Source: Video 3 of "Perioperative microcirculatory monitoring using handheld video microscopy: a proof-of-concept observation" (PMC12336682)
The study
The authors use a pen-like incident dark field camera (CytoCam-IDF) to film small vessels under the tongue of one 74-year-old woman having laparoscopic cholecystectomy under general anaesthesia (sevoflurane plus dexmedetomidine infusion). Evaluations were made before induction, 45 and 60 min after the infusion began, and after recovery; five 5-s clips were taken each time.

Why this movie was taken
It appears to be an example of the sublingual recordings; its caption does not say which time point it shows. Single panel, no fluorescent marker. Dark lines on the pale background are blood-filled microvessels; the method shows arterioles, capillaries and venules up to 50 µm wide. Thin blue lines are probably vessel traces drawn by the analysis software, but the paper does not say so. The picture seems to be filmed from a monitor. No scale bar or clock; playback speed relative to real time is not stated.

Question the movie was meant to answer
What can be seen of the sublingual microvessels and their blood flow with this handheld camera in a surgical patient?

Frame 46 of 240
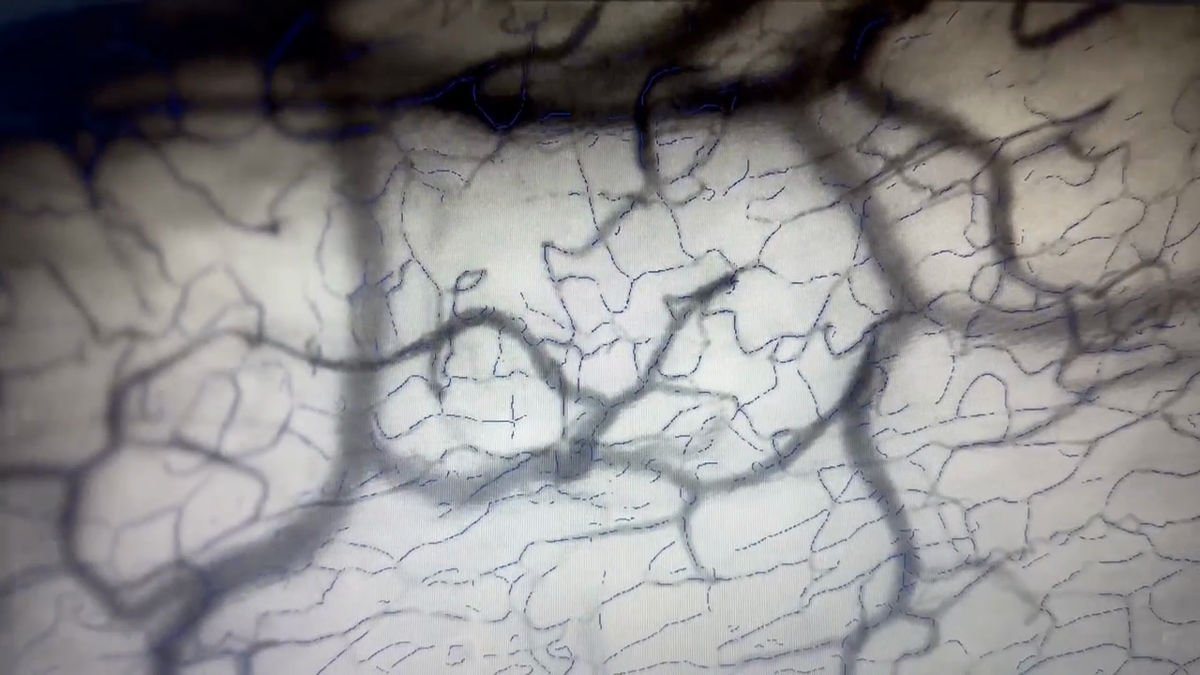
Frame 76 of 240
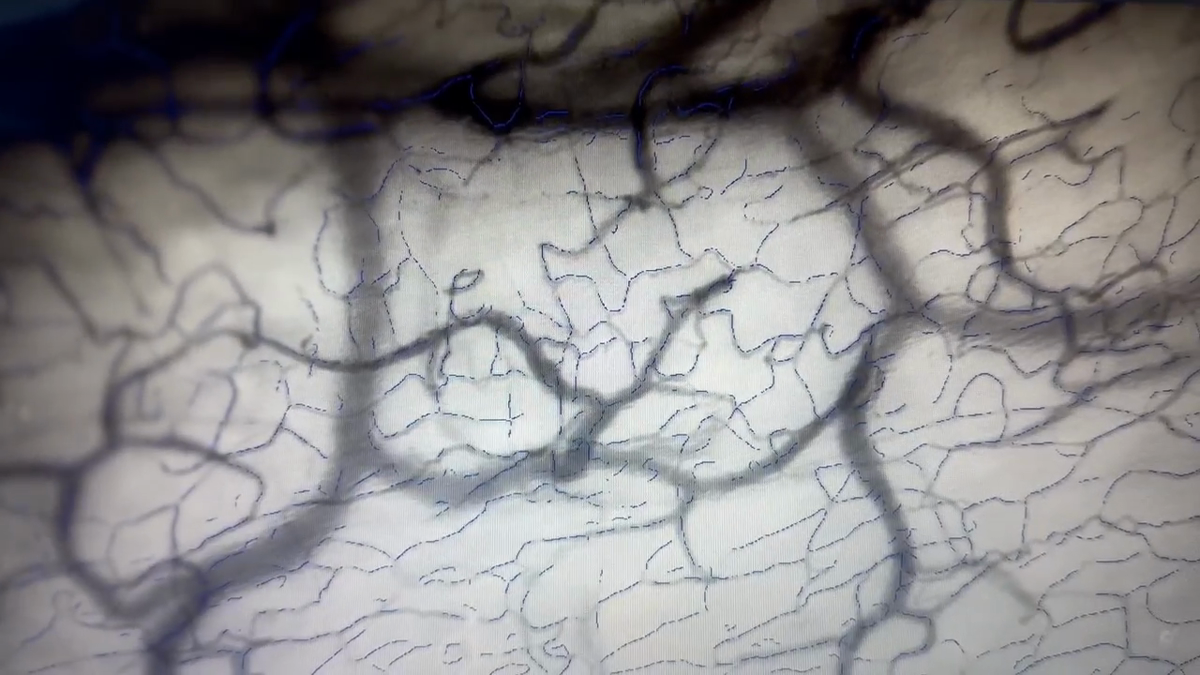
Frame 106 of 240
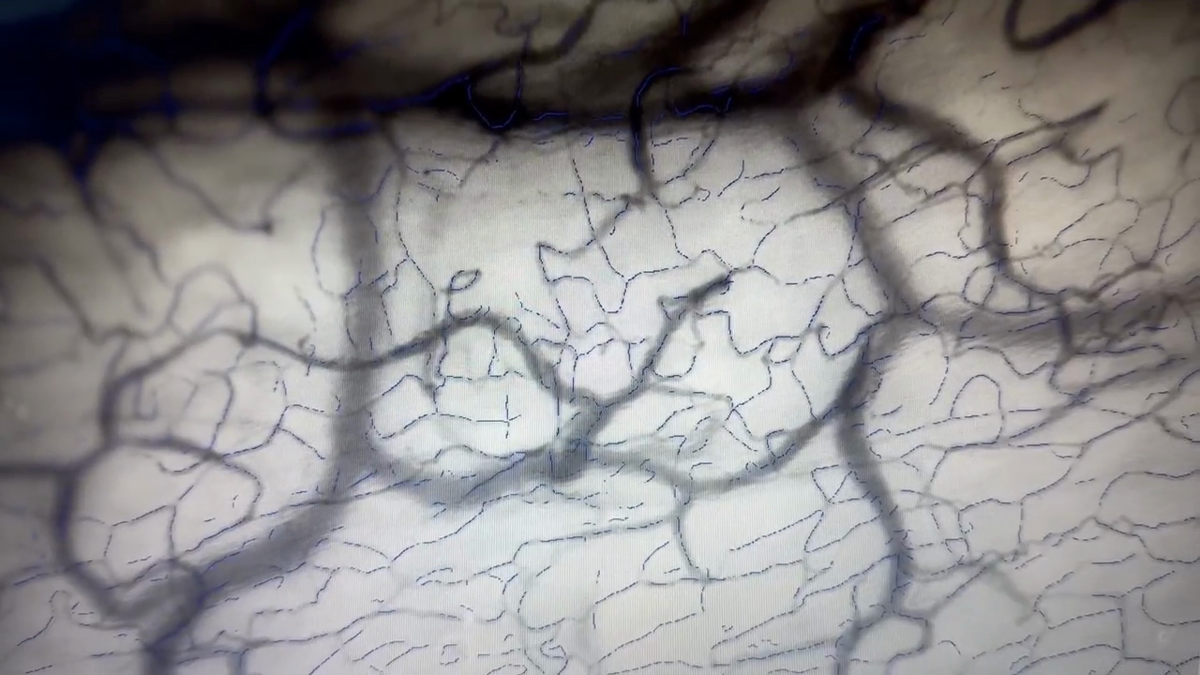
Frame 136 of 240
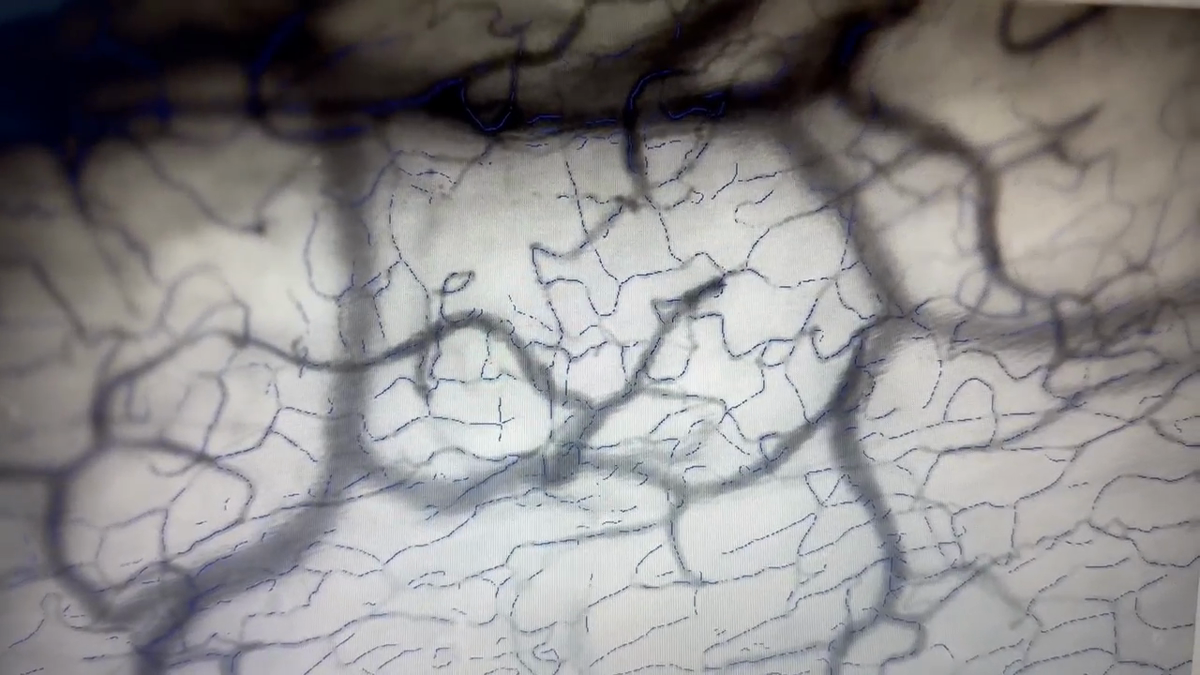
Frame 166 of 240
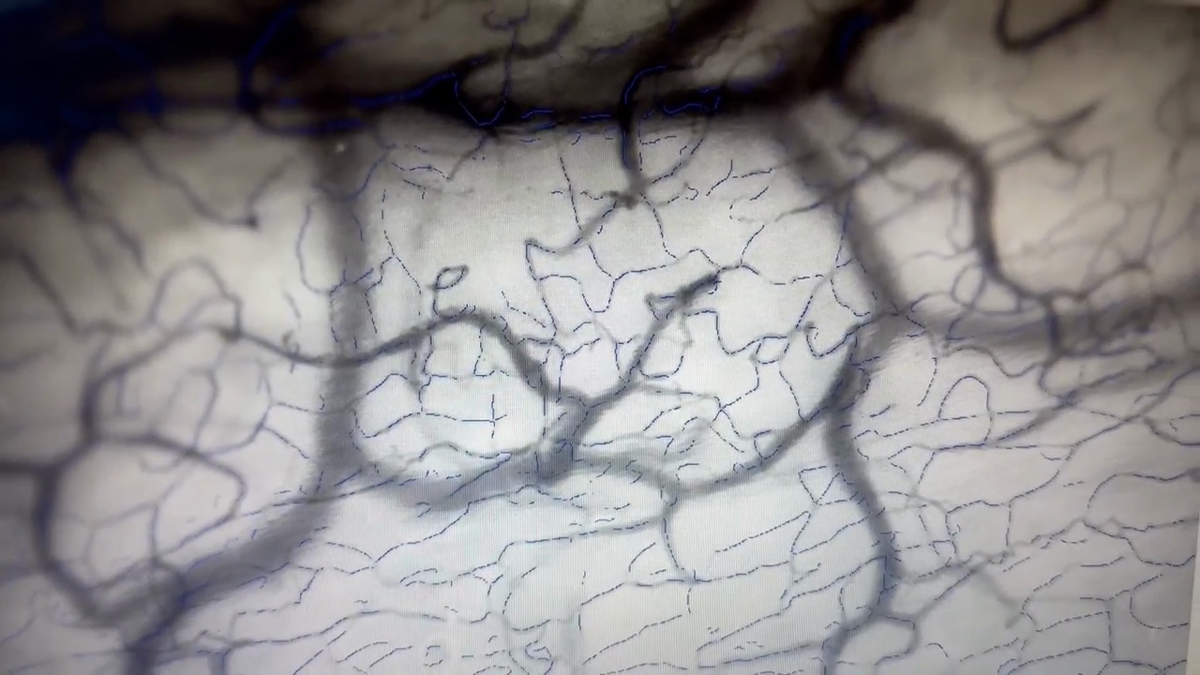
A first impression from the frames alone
The movie may contain a replay: the filmed clip probably restarts near frames 46 and 204, so the third dark phase could be the first one shown again. The whole picture jumps at about frame 46 and at about frame 204, 158 frames apart. The arch crown is darkest at about frames 69 and 225, 156 frames apart, which is about 21 to 23 frames after each jump. The descending limb also looks alike at matched offsets: frame 76 resembles 233, and frame 82 resembles 240. The curved vessel's pale stretch seen from about frame 224 has a counterpart before frame 76. The picture seems to be filmed from a monitor, so a looping short clip is a simple explanation. If so, frames 1 to 45 are the end of the same clip, and the notes counted one event twice as evidence of a rhythm. The local blur does not repeat at these offsets, so it could come from the filming rather than from the clip.

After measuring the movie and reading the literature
Clip restarts once, but no event is repeated
By matching moving blood texture to the paper's one other movie, we show that this film of a screen catches the end of a short clip and its restart at frame 46, while the second jump at frame 204 is a glitch within the clip, so the third dark phase in the arched vessel is a separate event and not a replay.

The concern was whether three dark phases in a sublingual vessel arch are three events or two, with one shown again because the filmed player looped.

Both jumps are real: frame 46 and frames 204-208 stand far above ordinary frame differences. They differ in kind. At 46 the tissue content changes and a dark margin vanishes while the camera view continues smoothly. At 204 tissue slides briefly against the blue capillary traces, then settles.

The decisive test used blood texture. I registered both movies elastically, masked the traces, kept fast vessel-scale fluctuations and correlated all frames. The paper's only other movie, mmc2, is the same clip without traces. Main frames 1-45 match its end in 8 of 8 vessel regions, frames 46-203 its first 87 frames in 7 of 8, and frames 210-240 its frames 93-112 in 8 of 8. One blurred region misplaces the middle stretch, and single frames near 142-158 match a later, similar phase better than the true one. Whole stretches still exceed every shifted alignment.

So the first reader is right that the clip restarts at 46 and that frames 1-45 are its end, but wrong about 204. No region places frames 210-240 at the clip's opening, and the pooled match there is about zero. Searching only mmc2 frames 76-115, the matched frame moves on from 90 (main 203) to 92 (main 210). Direct comparison at lags near 158 finds no match in 0 of 8 regions that rises above 0.04. Slow darkness alone does look alike at that lag in both limbs (r 0.57, 0.58) but not in the crown (-0.33) or curved vessel (-0.15), which explains the reader's impression.

The full clip lasts about 275 main-movie frames, longer than this movie, so nothing is seen twice. In mmc2, which has no restart, the crown darkens at frames 8, 59 and 108, and the main movie follows it (r 0.99, 0.93, 0.89). Double counting is therefore excluded for the crown. Intervals spanning frame 46 remain invalid, and playback speed relative to mmc2 varies by about 15%.

Untested: why the picture slips at 204. Stabilised rendering is likely, as published software names similar artefacts, but mmc2 is weak evidence, having moderate steps of its own. Frames 204-208 themselves were not matched. The cause of the dark phases was not tested.

The paper mentions neither looping nor that its two movies share a clip. This is a display artefact in one patient's clip, useful for reading the movie, without new biology.

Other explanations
1. Replay of period 158, restarts at both 46 and 204 (first reader). For: two abrupt jumps; similar slow darkness in the two limbs (r 0.57, 0.58). Against: texture match at that lag in 0 of 8 regions; 8 of 8 regions place 210-240 on the continuation; mmc2's 160 frames equal roughly 275 main frames. Likelihood 0.02.

2. Continuous recording with stabiliser jumps at both points. For: 204 is of this kind; region 'rightv' does not place frames 46-203 at the clip start. Against: 1-45 fits the end of mmc2 in 8 of 8 regions and 46-203 fits its start in 7 of 8. Likelihood 0.02.

3. Main movie edited by joining two films. For: content changes at 46. Against: camera position and traces are continuous across 46. No editing metadata could be read. Likelihood 0.03.

4. The mmc2 match is a registration artefact or a shared rhythm. For: a weak recurrence exists (mmc2 self-correlation about 0.05 at lags 51-52 and 100-101), and it beats identity in some single frames near main 142-158. Against: the ridge over whole stretches exceeds every shifted alignment at three filter widths. Likelihood 0.02.

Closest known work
Nearest opened: PMC6584696 (MicroTools, passages read), which stabilises such recordings and names stabilisation artefacts 'such as moving black borders and reduced or variable frame size'. Same: artefacts made by processing. Differs: no looped display.
PMC4722634 (IDF versus SDF quality, passages read): scores clip duration and stability; nothing on replay.
Not opened, search results only: PMC12472017 (mouse sublingual vasomotion) and PMC13558592 (frame-duplication detection).
What is left as new: only the correct time order of this one movie. No biology.

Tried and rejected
Global homography plus lag correlation was dominated by shared camera shake; its apparent peaks at lags 183-201 were not the best lags for frames 210-240 after elastic registration (a check searched lags up to 208). It also gave no main-to-mmc2 match, because a fixed one-to-one speed was assumed. Overlay-to-tissue displacement as a fingerprint showed the slip at 204 but no repeat. Arch kymographs show streaks in mmc2, but trace remnants spoil many rows in the main movie. One registration script failed and one call used an unsupported argument. No frame rate or scale was available, so no period in seconds is given.

